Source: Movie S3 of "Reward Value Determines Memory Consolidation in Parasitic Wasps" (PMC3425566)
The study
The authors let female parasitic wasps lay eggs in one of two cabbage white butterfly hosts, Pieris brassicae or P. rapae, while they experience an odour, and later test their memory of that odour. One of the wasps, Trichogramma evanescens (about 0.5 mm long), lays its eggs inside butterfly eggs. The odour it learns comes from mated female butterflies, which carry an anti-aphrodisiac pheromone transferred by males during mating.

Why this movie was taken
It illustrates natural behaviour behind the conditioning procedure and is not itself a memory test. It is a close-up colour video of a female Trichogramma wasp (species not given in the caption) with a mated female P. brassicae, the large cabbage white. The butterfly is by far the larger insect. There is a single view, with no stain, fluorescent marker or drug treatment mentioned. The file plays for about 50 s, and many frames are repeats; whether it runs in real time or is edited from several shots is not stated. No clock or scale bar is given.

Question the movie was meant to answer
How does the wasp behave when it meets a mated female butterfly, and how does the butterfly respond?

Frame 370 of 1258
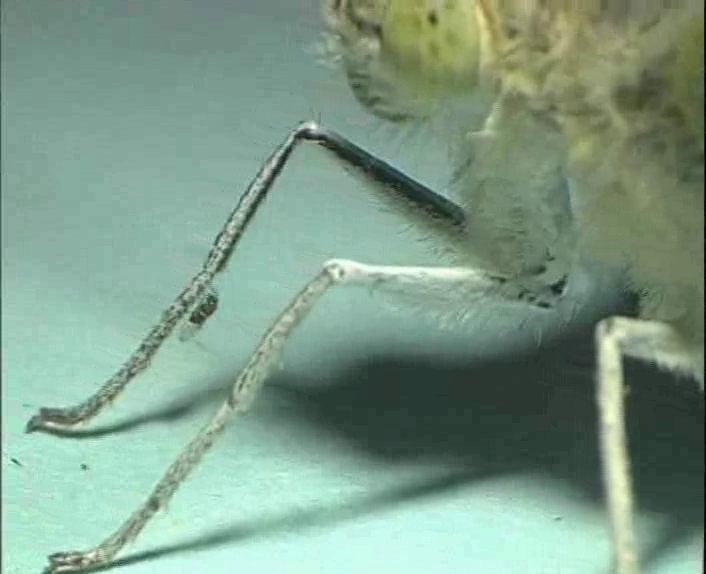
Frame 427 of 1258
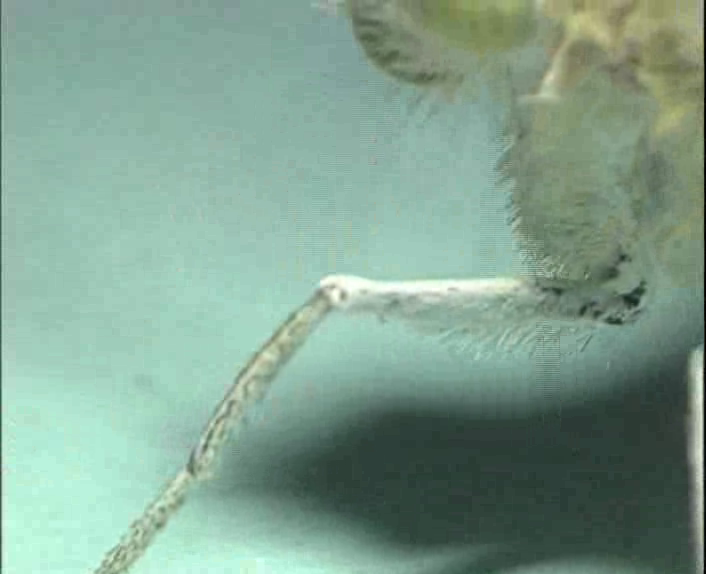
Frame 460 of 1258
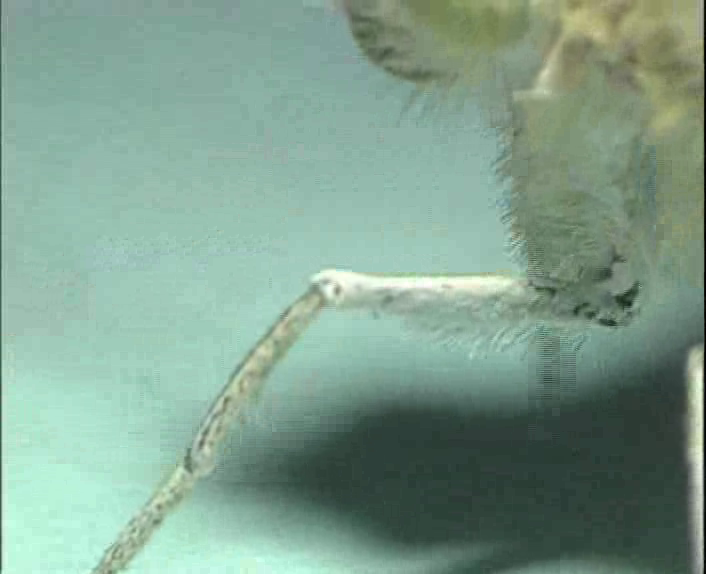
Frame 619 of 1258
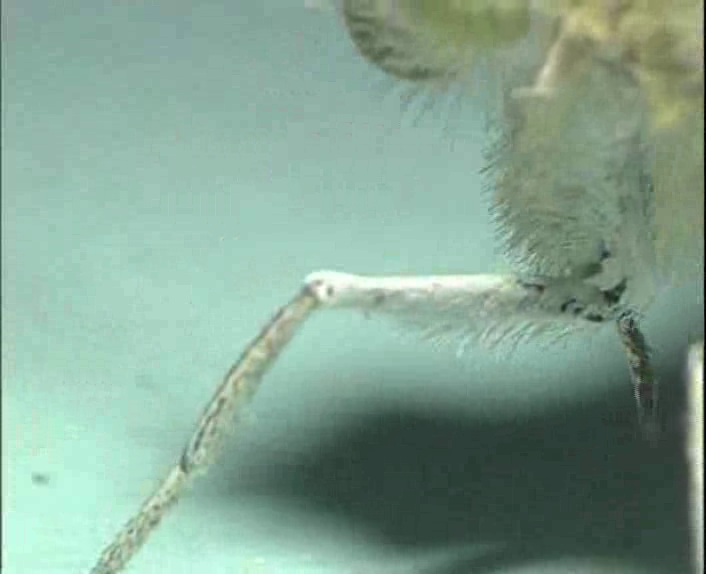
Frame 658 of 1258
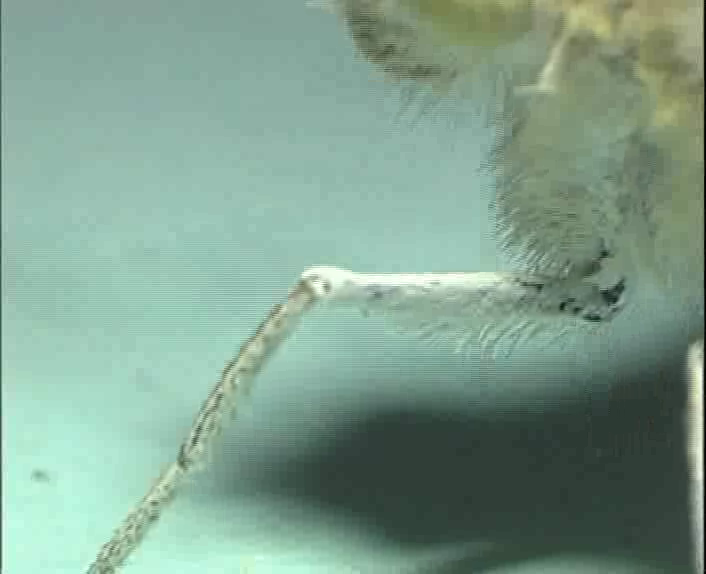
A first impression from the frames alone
Successive withdrawals seem to carry the leg farther back each time. Frames: the notes treat the withdrawals as repeats. In the sampled frames the hanging part lies under the nearer femur at 396 and 467, close to that leg's base at 503, at the base at 575 and behind it at 619, then eases forward at 647. The nearer knee and the dark marks at its leg base hardly shift, so reframing does not explain this. Established knowledge: insects such as locusts can aim cleaning strokes at the touched site and can change a response with repeated stimulation. Inference: the response may escalate, or the leg may be aimed according to where the wasp is. The deepest tuck follows a return on which the wasp had slipped back to near the tarsus (about 592), which fits escalation better than simple aiming. Frame 503 is partly motion-blurred, and only a few frames per hold are sampled.

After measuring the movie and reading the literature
Later tucks of wasp-bearing leg reach farther back
In one filmed bout, a cabbage white butterfly repeatedly snatched up the front leg on which a tiny wasp was climbing; the later of six tracked tucks reached farther back than the first two, but not farther every time, and after the last one the wasp was no longer visible on the part of the leg in view.

What cannot be settled comes first. The movie holds one bout, in one butterfly, from one view, with no controlled touch. It cannot show that repetition causes anything, and no further test could be run.

A tiny Trichogramma wasp climbs the far front leg of a female cabbage white. The butterfly snatches that leg up so that only its end hangs in view behind the nearer leg. The first reader thought each withdrawal carried it farther back, and suggested escalation or aiming.

I tracked the hanging end through all kept frames of six holds. Rearmost points relative to the nearer leg's base were -46, -43, +9, -15, +39 and +50 px. All 4 later holds pass the first two. 'Each time' is wrong: hold 4 falls short of hold 3, hold 2 is level with hold 1, and only 3 of 5 steps are deeper by knee or raw position. Medians of the last two holds are equal. Order and depth correlate at 0.94 or 0.89 according to the reference (p 0.017 or 0.033), flattering figures for six related strokes chosen by eye. The trend survives in the first 12 frames of each hold, so it is not a sampling artefact. Head and thorax moved only 3-7 px while the rearmost point moved 80 px relative to the thorax; the near-leg base slid about 20 px and inflates one measure. Each hold is a cycle of rearward drift and forward jumps, and full ranges overlap.

Aiming along the leg is not supported. In both pairs of holds with similar wasp site, depth differed, by 96 and 82 px, and site and depth are uncorrelated (rho 0.09). This is weak: sites were read by hand, pairs are also early versus late, and the wasp's side of the leg varied.

The wasp is on the leg at 6 of 6 returns before the last and not visible at the seventh. The foot is then out of frame, and the loss itself is unseen. The source caption says wasps on the leg 'can be kicked off', which fits. It gives no gradation; Figure 2 shows only memory.

Build-up of limb withdrawal with repeated weak touch is known as windup in turtles (PMC5671496). Only a measured trend in one bout is left as new, and key hitch-hiking papers were not reachable.

My reading: a real, ordinary removal behaviour (0.8). Build-up by repetition is possible (0.25); chance (0.35) and changing posture (0.25) are serious rivals. Fine-hair touches at fixed sites, with rest periods, would decide it.

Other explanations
1. Ordinary variation among six autocorrelated strokes. FOR: n = 6, one bout, post-hoc trend, 2 of 5 steps not deeper by knee or raw position. AGAINST: 80-96 px size, agreement of maximum, median and early-phase measures. About 0.35. 
2. Slow change in posture or swing plane. FOR: near-leg base slid about 20 px, knee about 13-15 px; single view hides sideways movement. AGAINST: head and thorax moved only 3-7 px. About 0.25. 
3. Aiming by the wasp's site along the leg. FOR: locusts aim scratches (PMC6739809). AGAINST: rho 0.09 with n = 6, p 0.87, and the 2 matched pairs. Weak test: pairs are also early versus late, the wasp's face of the leg differed before hold 6, and its site during a hold is unseen. About 0.1. 
4. Sampling of different phases. Every hold does drift rearward, but hold 1, tracked over 36 frames, never passed -46, and the trend survives in the first 12 frames. Under 0.05. 
5. Reframing or trunk movement explains all: under 0.03. 
6. Grooming stroke rather than kick, not exclusive of the main explanation. FOR: ghost images put the lifted leg near the head at 385, 493, 547, 568 and the drift-then-jump looks like a stroke. The hidden part cannot be seen, so untested.

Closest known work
Nearest for the event: PMC3425566 (source, passages opened): wasps on the leg can be kicked off. What is left as new is only the measured rearward trend within one bout. 
Nearest for the pattern: PMC5671496 (opened in passages): turtle flexion reflex winds up with identical weak touches seconds apart; same kind of change and timescale, but controlled stimuli and nerve recording in a vertebrate. 
PMC6739809 (opened in passages): locusts aim scratches at touched wing sites; same function, concerns aiming not growth. 
PMC9210751 (opened in passages): phoretic mites raise grooming frequency in termites; no limb movement measured. 
PMC11695572 (opened in passages): review naming kicking as a host defence; no gradation in the passages read. 
Searches gave no closer title. The hitch-hiking papers cited as refs 22-24 were not returned and not read, so absence in print is not shown.

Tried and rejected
The first tracker locked onto the dark right edge near x = 680 and its leg values were discarded; replaced by a narrow black top-hat tracker checked by overlay. Hold length does not explain depth (rho 0.31, p 0.54). Wasp site does not (rho 0.09, p 0.87). A plain thorax patch matched poorly (about 0.65) and was replaced by sharper landmarks (r 0.90-0.99). The strict 'each time' claim was rejected (3 to 4 of 5 steps). The last search was refused, quota spent, and no calls remained for further tests.

